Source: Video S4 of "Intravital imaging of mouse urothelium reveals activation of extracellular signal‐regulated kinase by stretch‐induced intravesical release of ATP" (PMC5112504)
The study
The authors image the bladder wall of living, anaesthetised female mice by two-photon microscopy through a vacuum-stabilized window, with the pressure inside the bladder set by the height of a saline bottle. The mice express a FRET biosensor for ERK activity, and the authors test how the bladder lining responds to raised pressure.

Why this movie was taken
Raised pressure could also alter blood supply, so the authors needed a way to measure flow. It shows a suburothelial arteriole (those measured were 15-30 µm wide), by the text in an Eisuke-NES mouse, whose biosensor (EKAREV-NES) is cytoplasmic. Grey shows biosensor fluorescence; the exact channel is not stated. Red blood cells do not express it; platelets (about 2-3 µm) and larger white cells do. The image is built line by line, 1.736 ms per line, so a fast-moving object can be recorded at several positions within one frame. Single panel, about 1.8 frames per second; printed clock 0 to 56 s; scale bar 10 µm. The bladder pressure in this movie is not stated.

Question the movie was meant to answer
Can single platelets be followed in the arteriole, and how do they move across its width and over time?

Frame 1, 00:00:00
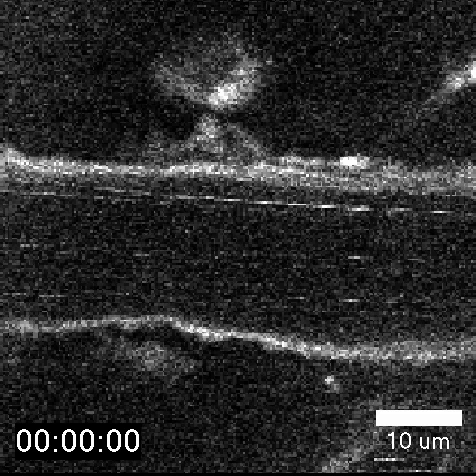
A suburothelial arteriole crosses the field, feeding the tissue beneath the bladder lining. Its wall, normally endothelium wrapped in smooth muscle, fluoresces because its cells express the cytoplasmic biosensor, though the layers cannot be told apart here. The branched signal next to the wall is probably from stromal or perivascular cells. Smooth muscle tone sets the vessel's diameter, which together with driving pressure governs flow. The authors need to know whether raised bladder pressure alters this supply, so they use labelled platelets as natural flow tracers. Unlabelled red cells and plasma leave the lumen dark.

The vessel is open, about 17 µm across, and perfused. A row of short dashes lies 2-3 µm inside one wall, most likely one platelet caught on successive scan lines. The dashes are about 3.5-4 µm apart; if each step is one line, the platelet is travelling at roughly 2 mm/s. The row shifts only about 2 µm across the vessel, close to one platelet's width, so its slant probably reflects the advancing scan rather than drift away from the wall. Fainter, sparser dashes deeper in the lumen suggest other platelets. In other arterioles, red cells crowd the centre and push platelets outward, while flow is fastest at the axis; one frame cannot establish either pattern here.

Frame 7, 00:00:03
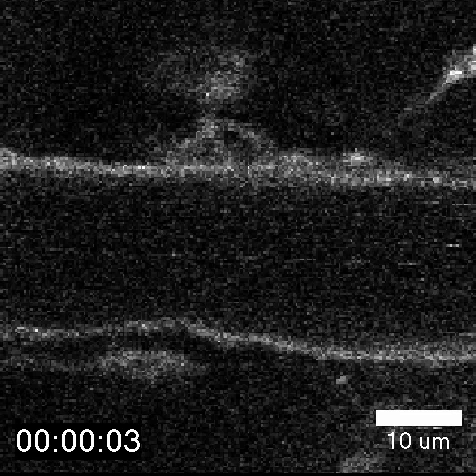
Blood flows through the arteriole in layers, and single platelets now reveal the shear: those closest to the wall travel slowest. Hugging the wall, one platelet leaves steps about 2 µm apart, or roughly 1.3 mm/s if each step is one scan line. Another, a micron or so deeper, steps about 4 µm (2.4 mm/s), while platelets near the axis leave sparse steps of 7-8 µm (about 4 mm/s). Near the opposite wall a later platelet again steps about 4 µm. Drag at the endothelium probably produces this gradient. All rows slant the same way, so flow keeps one direction, and no platelet visibly sticks.

Platelets appear at both margins and centrally, but fast central ones leave fewer marks, so margination remains unproven. The lumen, nearly streak-free at 3 s, does not show that flow stopped: few platelets are sampled per scan. Wall, stroma and even the dark lumen dim together between 2 and 3 s, so less light is being collected from the whole field and the cells have not lost biosensor. Lumen width is nearly unchanged, giving no clear sign of altered smooth muscle tone.

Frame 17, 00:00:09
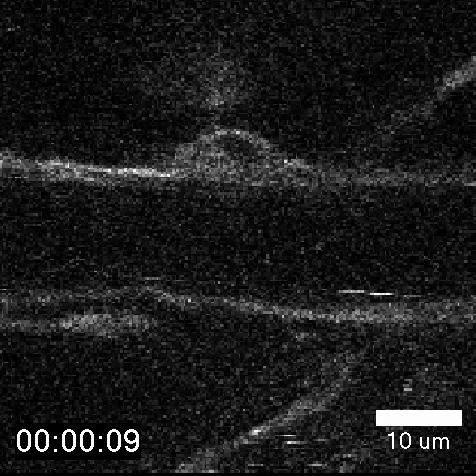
Platelets keep streaming through the arteriole, and the slower-at-the-wall pattern recurs. At 4 s, one beside the wall steps about 4 µm (roughly 2.5 mm/s if one step is one scan line), while others deeper in the lumen step 5.5-6 µm (about 3.5 mm/s). At 5 s one skirts the near wall, then several run along the far wall together at about 3 µm per step (under 2 mm/s) while a deeper one steps just over 6 µm. At 9 s, a platelet near the far wall still steps about 3.5 µm, so flow shows no clear slowing and none visibly sticks.

The lumen narrows by 3-4 µm in a single scan twice, at 5 s and again at 9 s; by the next scan after the first, at 6 s, it had fully recovered. Each time the far wall, its neighbouring cell and the bright speck beyond it shift together, toward the lumen and along the vessel, while the near wall and its arched cell stay put. A whole block of tissue moving partway through the scan, from breathing or bladder movement, explains this better than smooth muscle constriction, which would not normally reverse in half a second. Later frames must show whether the 9 s narrowing also recovers.

Short dashes beyond the far wall, beside the oblique stromal band there, suggest platelets in a second small vessel; they are most numerous when the 5 s shift brings that tissue into view.

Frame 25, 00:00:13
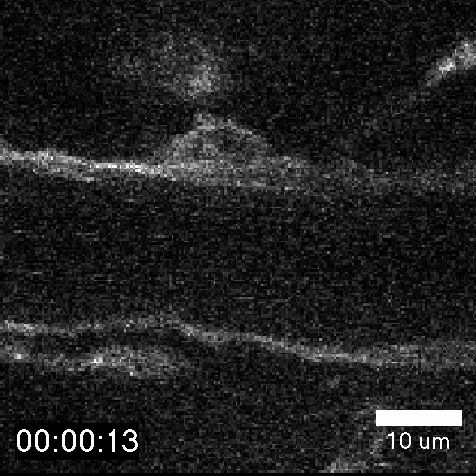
The arteriole is back to about 17-18 µm by the next scan and holds that width to 13 s, so the 9 s narrowing was not constriction: smooth muscle tone would not normally reverse within half a second. The far wall, its neighbouring cell and the oblique stromal band beyond it return together, confirming that tissue movement partway through the scan distorted the vessel.

Blood keeps flowing in the same direction, with its shear intact. Platelets about 2 µm from the near wall step 3.5-4.5 µm (2-2.7 mm/s if each step is one scan line), while deeper ones step 6-7 µm (about 3.5-4 mm/s).

Two larger bodies also pass. At 9 s one in mid-lumen leaves marks over 5 µm long, stepping about 5 µm. At 13 s another crosses the whole field about 4 µm from the far wall, leaving marks 6-7 µm long that join end to end. Each is probably a white cell or a platelet clump, since a lone platelet of 2-3 µm at that speed should leave gaps; trail length alone would not tell, because the vessel tilts with the scan and keeps cells on the scan line. They pass without stopping. The latest scan, nearly platelet-free, follows within a second, so it reflects sparse sampling rather than stalled flow.

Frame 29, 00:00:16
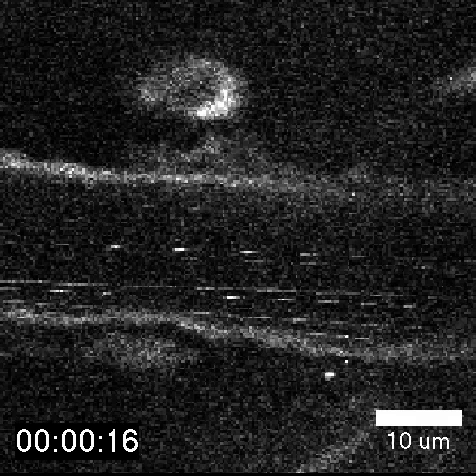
The arteriole still carries brisk, sheared flow, and several platelets now pass within a single scan. At 15 s, platelets skim both walls, one along the near wall stepping about 4.5 µm (2.6 mm/s if each step is one line) and others along the far wall only about 3 µm (1.7 mm/s). At 16 s one near the axis steps about 7.5 µm (4.3 mm/s). Another cell, only 3-4 µm from the far wall, moves about as fast, while a neighbour at similar depth steps 5 µm. That hints at a blunted profile, which a red-cell core can produce in other arterioles, but the fast cell's marks are about 6 µm long, so it is probably a white cell or platelet clump, and depth out of plane is unknown. Most rows run within 4 µm of a wall, favouring margination without proving it, since fast central platelets leave fewer marks.

The cell outside the near wall sharpens into a ring, fitting the biosensor's exclusion from its nucleus, while the neighbouring perivascular signal fades. A focus shift probably explains this, and also the lumen's 1-2 µm narrowing, rather than ERK signalling or constriction.

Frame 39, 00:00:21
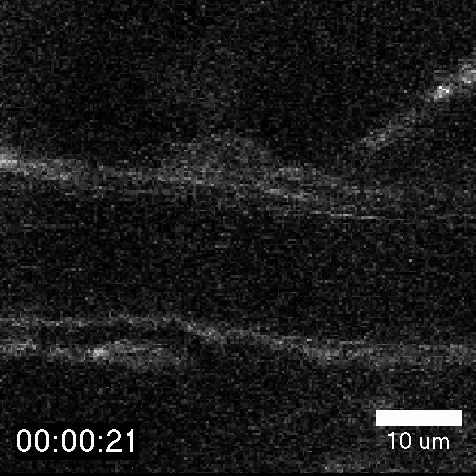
Flow persists through the arteriole at an unchanged pace even as fewer platelets are caught. At 17 s one platelet touching the near wall steps only about 2.4 µm (1.4 mm/s if each step is one line) while deeper ones step 6-7 µm (nearly 4 mm/s); at 18 s tight rows hug the wall opposite the ring-shaped cell, stepping 3-4 µm (about 2 mm/s). By 20-21 s rows are fewer but can still be measured. One about 2-3 µm inside the near wall steps 5.4 µm (3.1 mm/s), and at 21 s a row in mid-lumen steps about 5.2 µm (3 mm/s). Both keep the same direction and fall within the earlier range, so flow has neither slowed nor reversed. The mid-lumen marks are mostly 4-5 µm long, more than a platelet's width, so this may be a white cell or clump.

The ring-shaped cell is sharpest around 17 s and almost gone by 21 s, while the oblique stromal band outside the near wall and the perivascular cell outside the opposite wall brighten. These opposite changes within seconds fit tissue moving through the focal plane, not migration or biosensor loss. Out-of-focus platelets probably dim too. The lumen remains about 18 µm wide, with no sign of constriction.

A bright speck outside the lumen stays put from 16 to 18 s, so it is not a flowing platelet.

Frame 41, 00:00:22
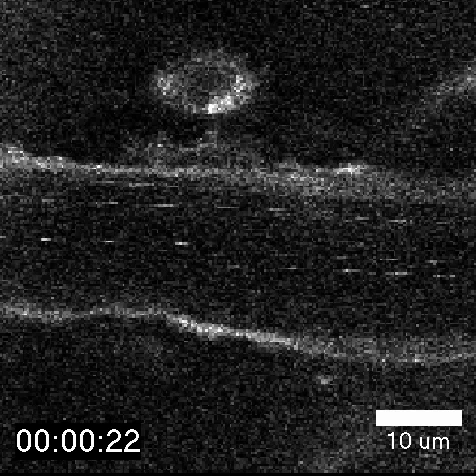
Platelets stream across nearly the whole arteriole width, showing that flow stayed brisk while the 20-21 s scans caught few. Just before this scan, one runs about 3 µm from the far wall, stepping roughly 4 µm (2.3 mm/s if each step is one line). Now one hugging the near wall steps about 3.7 µm (2 mm/s), another 4 µm inside it mostly 6-7 µm (about 4 mm/s), and one near the axis 7-8 µm (above 4 mm/s).

Other apparently central platelets step only 5-7 µm. They may lie above or below the axis, or the heartbeat may vary their speed; one scan cannot separate these. Several central platelets also weaken the case for strict margination.

The ring-shaped cell returns, with a thin link toward the wall, as the oblique band and the cell outside the far wall fade. This reversal supports tissue moving through focus. The stationary speck also returns, while lumen width shows no clear constriction.

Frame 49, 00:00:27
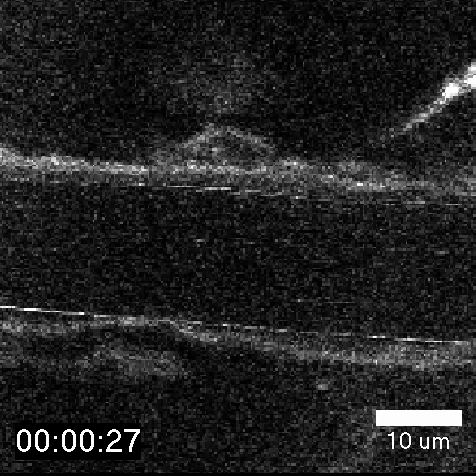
Platelets skim both walls of the arteriole in almost every scan, where drag holds them to a fraction of the central speed. At 23 s one near the axis steps 7-8 µm (over 4 mm/s if one step is one line). At 24 s a nearly end-to-end trail follows the near wall, stepping about 3.3 µm (1.9 mm/s), slow enough for a lone platelet to leave it. At 26 s rows along both walls step about 4 µm while several platelets cross the interior together at 5-6.5 µm (3-3.8 mm/s), showing the layers in one scan. At 27 s one touching the near wall steps only 2-2.5 µm (about 1.3 mm/s), matching the wall speed at 3 s. In the latest scan another passes within about 2 µm of the far wall, somewhat faster at 3-3.5 µm (near 2 mm/s), and continues past its inward bulge without visibly sticking. Flow therefore seems steady. Repeated rows at both walls strengthen the case for margination, though slow platelets still leave more marks.

The ring-shaped cell fades again as the oblique band and the cell beyond the far wall brighten, another focus shift. An arched cell emerges against the near wall; its apex probably formed the "link" noted at 22 s. The lumen stays about 17 µm wide, without evident constriction.

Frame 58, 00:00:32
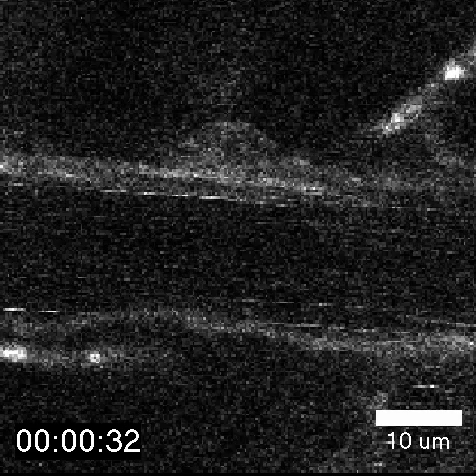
Platelets continue to trace sheared flow, fastest away from the arteriole's walls, with no sign of stalling or reversal. At 28 s several cross the lumen's interior together, one stepping about 5 µm (3 mm/s if each step is one line). At 29 s another runs 3-4 µm inside the near wall at a similar pace. By 32 s a platelet closer to that wall steps about 3.7 µm (2 mm/s), while two skirting the far side step roughly 4 µm (2.3-2.5 mm/s). Both margins stay populated, and none visibly sticks.

The arched cell and the haze outside it fade over these five seconds, while the cell beyond the far wall resolves into two bright spots and a branch appears beside the oblique band. This steadier change suggests tissue drifting through focus. The near wall thickens inward and the lumen looks 1-2 µm narrower at mid-field but little changed downstream, which fits a shallower optical section better than constriction.

Isolated short dashes outside the far wall probably mark platelets in another small vessel there, but no regular row confirms it.

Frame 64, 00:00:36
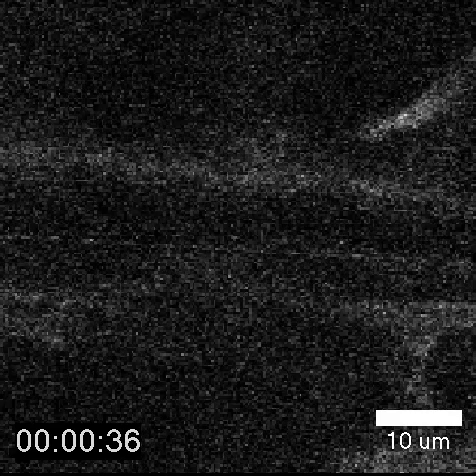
Blood keeps moving through the arteriole until the tissue abruptly shifts in the last half-second. At 33 s a platelet 4-5 µm inside the near wall steps about 7.5 µm (over 4 mm/s if each step is one line); at 34 s another skims the far wall. At 35 s one cell crosses the whole field 2-3 µm inside the near wall, stepping 5-6 µm (just over 3 mm/s). Its long, nearly joined dashes suggest a white cell or platelet clump, which passes without rolling or sticking.

By 36 s both walls dim, the bright cell beyond the far wall vanishes, and the far wall and its stromal branch shift about 4 µm. The lumen looks about 14 µm wide, as it did at 9 s. Sudden tissue movement again explains this better than constriction, though only later scans can confirm recovery. Faint mid-lumen dashes step only about 4 µm: the focal plane may now cut nearer the vessel's roof or floor, where flow is slower, so this is not good evidence of reduced flow.

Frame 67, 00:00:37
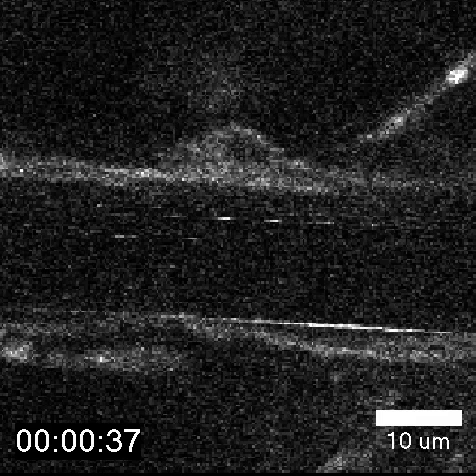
The arteriole regains its width within about a second, so the 36 s narrowing again looks like tissue displacement, not smooth muscle constriction. It lasted two scans, longer than at 9 s, which favours a brief change in the plane sampled. As the lumen returns to roughly 16 µm near the far wall's bulge and 18-19 µm downstream, both walls, the arched cell and the cell beyond the far wall also return.

Flow continues throughout with the same slant and shear. In the narrow view, one platelet still steps about 5 µm (3 mm/s if each step is one line). Now a platelet about 3 µm inside the near wall steps 5.5-6 µm (just over 3 mm/s), and one nearer the axis 7.5 µm (over 4 mm/s).

Along the far wall, one bright cell grazes the bulge and leaves a continuous trail, without visibly sticking. It advances about 4 µm per step (2.3 mm/s), yet its brightest marks are 5-7 µm long and overlap from one line to the next, so it is much longer than a single platelet and is probably a white cell or platelet clump.

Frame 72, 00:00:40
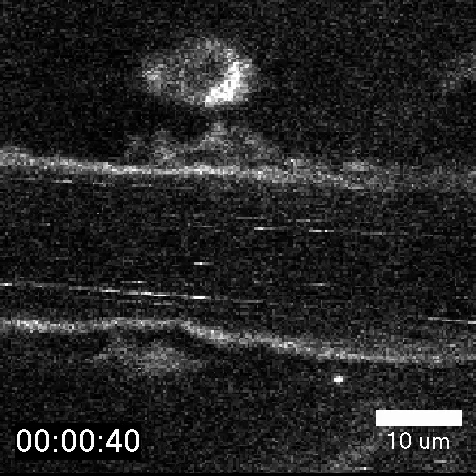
The arteriole keeps its sheared flow, with no sign of slowing or altered tone. Platelets within 1-2 µm of the near wall leave almost end-to-end trails, stepping nearly 4 µm at 38 s (2.2 mm/s if each step is one line) and just under 3 µm at 40 s (1.6 mm/s). At 39 s deeper ones step 6-7 µm (3.5-4 mm/s). Now one 5-6 µm inside the near wall steps about 6.5 µm, while a row about 3 µm from the far wall steps 3-3.5 µm (just under 2 mm/s). The sparse scan between these busy ones again reflects sampling, not a stall.

The ring-shaped cell returns and brightens as the oblique band fades, so tissue drift through focus explains this better than ERK signalling. The arched cell first shows a dark centre, fitting nuclear exclusion of the biosensor, then breaks into patches. Its apex points at the ring-shaped cell across a dark gap, supporting the view that no true link joined that cell to the wall. The stationary speck also returns, and the lumen holds at 17-19 µm.

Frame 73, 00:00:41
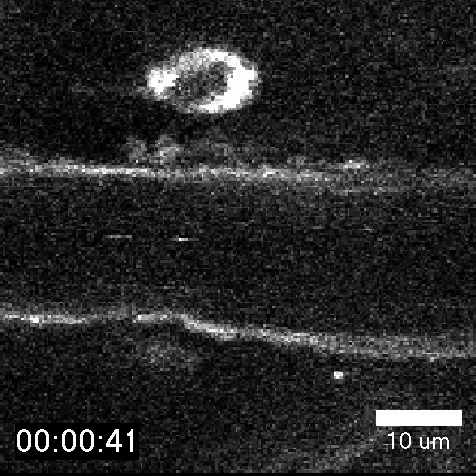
The arteriole remains perfused, and one platelet near its axis shows the core flow is still fast. It lies about 8 µm inside the near wall of a 17 µm lumen and leaves two marks about 7.5 µm apart, or just over 4 mm/s if they come from successive scan lines. This matches earlier axial platelets, though it rests on a single step. Few others appear and none clearly skims a wall, so this scan adds little on margination.

The ring-shaped cell outside the near wall is now cut through its middle: bright cytoplasm surrounds a dark nucleus, the clearest sign yet that the biosensor is excluded from the nucleus. The arched cell's apex fades at the same time, leaving a dark gap. Opposite changes within about a second fit tissue moving through focus, since ERK responses usually take minutes.

The bright speck shifts about half a micron along with the far wall, so it is held in the tissue. Lumen width is essentially unchanged, with no sign of constriction.

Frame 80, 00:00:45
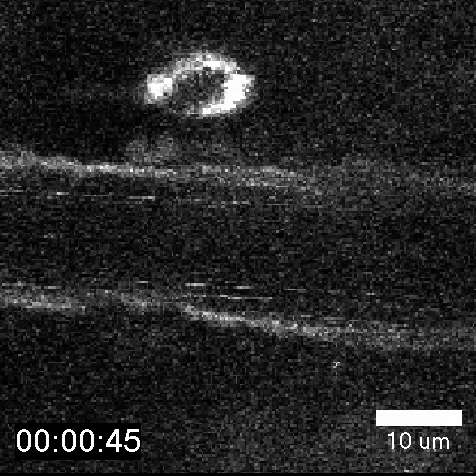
Platelets keep skimming both walls of the arteriole, and their speed again falls toward the endothelium. At 41 s one within about 2 µm of the near wall leaves end-to-end marks stepping 2.5 µm (about 1.4 mm/s if each step is one line), matching the wall speed at 3 and 27 s. At 42 s a bright trail grazes the far wall upstream of the bulge and is gone soon after, so it did not stick. At 44-45 s, platelets about 3 µm inside either wall step 5-6 µm (near 3 mm/s). Repeated rows at both margins favour margination, still with the bias toward slow cells.

In the latest scan the lumen looks about 1.5 µm narrower as the far wall moves inward. The stationary speck moves with it by a similar distance and dims, while the oblique band and the cell beyond that wall fade. Such an abrupt combined change favours tissue displacement over constriction, though persistence is untested.

At 41 s, dashes beside the oblique band again suggest flow in a second small vessel.

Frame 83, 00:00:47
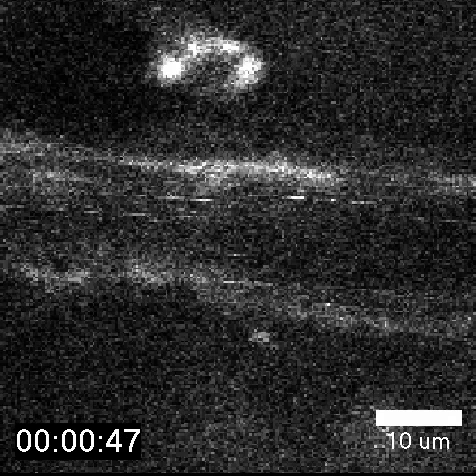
Blood flow stays layered, and one platelet gives the clearest view yet of drag at the endothelium. At 45 s it slides along the near wall for over 30 µm, leaving almost end-to-end marks about 2.5 µm apart (1.4-1.5 mm/s if each step is one scan line). A single platelet could leave such a trail, and it is gone by the next scan, so it did not stick. Meanwhile another, 2-3 µm inside the far wall, steps nearly 5 µm (2.8 mm/s), and at 46 s platelets near mid-lumen step about 6 µm (3.5 mm/s). In the latest scan, platelets about 3.5 µm inside the near wall step 3.8-4.2 µm (2.2-2.4 mm/s), and a deeper one about 5 µm.

The lumen regained about 18 µm downstream at 46 s, but upstream the far wall stayed 2-3 µm inward from 45 to 46 s. It now moves in by nearly 5 µm, leaving only 12-13 µm upstream. Both walls and the ring-shaped cell shift the same way, the far wall most, while the lumen fills with haze to about twice its usual brightness. That fits the tissue tilting or rising so that the section cuts nearer the vessel's roof or floor, rather than a uniform constriction. The ring opens into an arch, while a different spot appears beyond the far wall as the earlier speck disappears.

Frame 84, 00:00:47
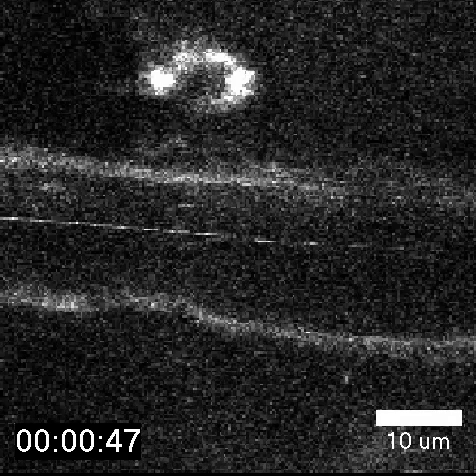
The arteriole recovers most of its calibre within half a second, to about 15 µm upstream and 17-18 µm downstream, so the deepest narrowing was tissue movement rather than smooth muscle constriction. The far wall returns about 3 µm while the near wall and ring-shaped cell move about 1.5 µm the same way; upstream, that wall still lies 1.5-2 µm inward of its place at 44 s. The haze in the lumen clears at the same time. The ring-shaped cell's rim partly closes again around its dark nucleus, and the spot beyond the far wall gives way to a tiny speck, perhaps the earlier one.

Flow continues, but mid-lumen platelets are not always fast. Some 6-7 µm inside the near wall, one leaves nearly end-to-end marks stepping about 3 µm (1.7-2 mm/s if each step is one scan line), less than half the pace of earlier axial platelets. It probably travels near the unseen roof or floor; a slow phase of the heartbeat is also possible. Farther downstream, marks step about 5.5 µm (just over 3 mm/s), and a break in the row's slant suggests a second platelet rather than one accelerating.

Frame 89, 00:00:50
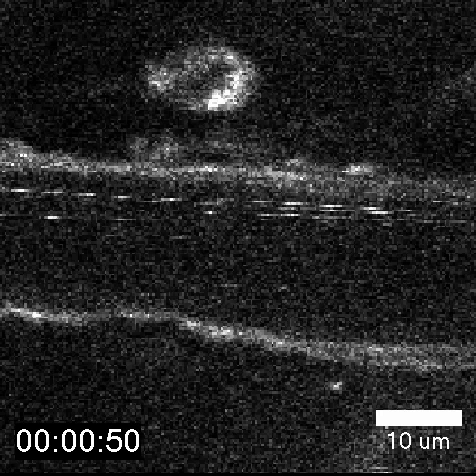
Several platelets now run side by side along the near wall, 3-5 µm inside it, in layers of brisk flow. The clearest row steps 4-5 µm (about 2.5 mm/s if each step is one scan line); the overlapping rows downstream probably belong to different platelets. At 48 s platelets skim both walls at once. One about 3 µm inside the near wall steps roughly 4.4 µm, and the one on the far wall leaves nearly end-to-end marks before the bulge, so it is slower. At 49 s the margins briefly empty and only faint mid-lumen marks remain. Rows keep returning to the margins, which supports margination, still biased toward slow cells. None visibly sticks.

The arteriole's lumen looks 1-1.5 µm wider, but stays within its earlier 17-19 µm range. The far wall and tissue speck move together, and the ring-shaped cell closes, then steadily dims as perivascular signal appears along the near wall. Drift to a slightly different optical section explains this better than smooth muscle relaxation.

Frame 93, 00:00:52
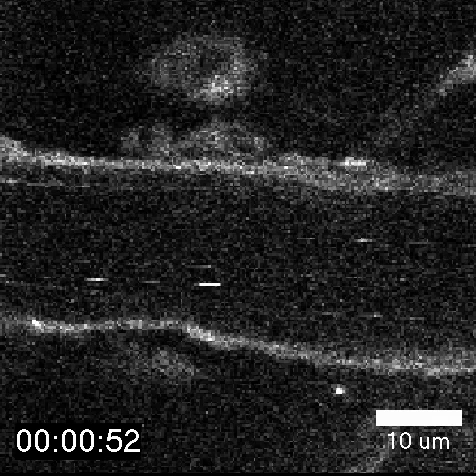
Fast flow reaches close to the arteriole's margins, with slow layers against the endothelium. At 51 s platelets about 3-4 µm inside the near wall step nearly 7 µm (4 mm/s if each step is one scan line), close to the 7-8 µm of one near the axis. Others, grazing the far wall past its bulge, step only about 2.5-3 µm (1.5 mm/s) and are not held. So steep a rise over a few microns strengthens the hint of a blunted profile. But at 52 s bright marks at a similar depth step about 4-4.5 µm, so out-of-plane position or the heartbeat still confuses speed with depth. In the latest scan a platelet 5 µm from the far wall steps 6.5 µm (just under 4 mm/s).

The lumen widens, narrows and widens again by about 2 µm between scans, too quickly for a change in smooth muscle tone. Tissue movement or arterial pulsation could do this. The ring-shaped cell fades as the arched cell and oblique band return, showing that the tissue has again moved through focus.

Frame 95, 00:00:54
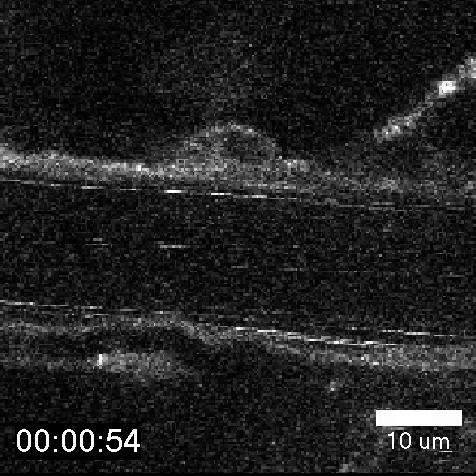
The arteriole's flow layers are unusually clear: several platelets skim both walls in one scan, and speed falls toward the endothelium. About 1-2 µm inside the near wall, one platelet steps 4.5-5 µm (2.7 mm/s if each step is one scan line). Just past the far wall's bulge, another leaves nearly end-to-end marks stepping about 2.5 µm (1.4 mm/s), while one a micron or two deeper steps 3.5 µm (2 mm/s). A mid-lumen platelet steps 6-6.5 µm, about 3.6 mm/s. These values match those from the first seconds, so flow shows no sustained slowing.

At 53 s, mid-lumen marks step 6-8 µm, again showing that platelets are not confined to the margins. Two dashes outside the far wall then may mark another small vessel.

The ring-shaped cell almost disappears as the arched cell, with its dark centre, and the oblique band sharpen, continuing the focus drift. The lumen looks 1-2 µm narrower downstream but stays within its earlier range, giving no good evidence of constriction.

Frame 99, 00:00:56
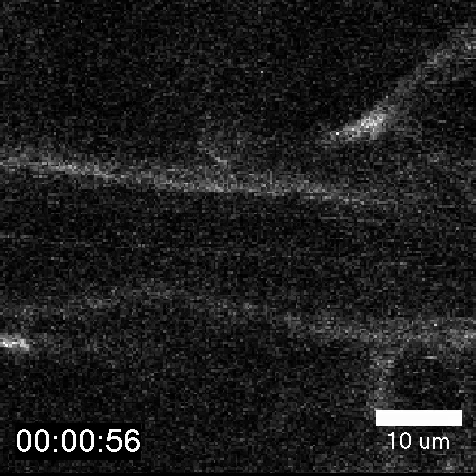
Platelets keep riding in flow layers until the tissue appears to shift again. A platelet about 5 µm inside the near wall first steps 8 µm (4.6 mm/s if each step is one scan line). One at 55 s, 1-2 µm from the far wall, leaves end-to-end marks stepping 3.5 µm (2 mm/s). Next, one skirting the near wall steps roughly 4 µm, with another deeper stepping about 6 µm.

The lumen then narrows over two scans by about 3-4 µm while the walls dim, the arched cell fades and a branch joins the far wall. As at 36 s, this favours an altered optical section over constriction, but recovery is untested. Dashes beside the new branch strengthen the case for a second small vessel.

Single platelets can thus be followed within a scan, slower at the endothelium, with no sustained slowing; margination remains suggestive. The latest scan's sparse platelets do not show stopped flow.

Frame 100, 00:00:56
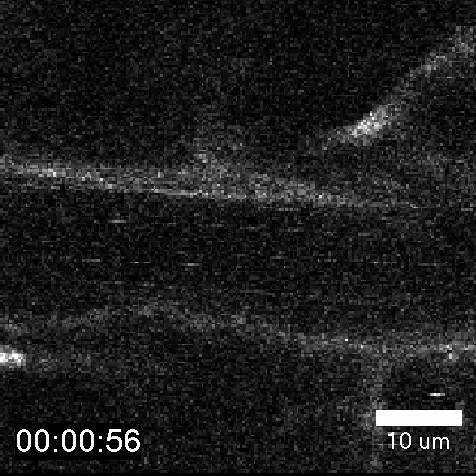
Blood is still moving briskly through the arteriole, so the nearly platelet-free scan just before this one was sparse sampling, not stalled flow. About 8 µm inside the near wall, slightly past mid-lumen, one platelet leaves marks stepping about 6 µm (3.4 mm/s if each step is one scan line). Fainter marks downstream on almost the same scan lines suggest a second platelet moving at similar speed. A bright dash about 4 µm inside the near wall has a faint successor at a comparable step. This again hints at a blunted profile, but depth out of plane is unknown.

The lumen now regains about 1 µm, to roughly 13 µm upstream and 15-16 µm downstream. The far wall and the bright cell beyond it shift together by about 1.7 µm, and the near wall moves the same way by less. That favours tissue displacement over constriction, though recovery is only partial. Another bright dash beside the branch supports flow in a second small vessel.

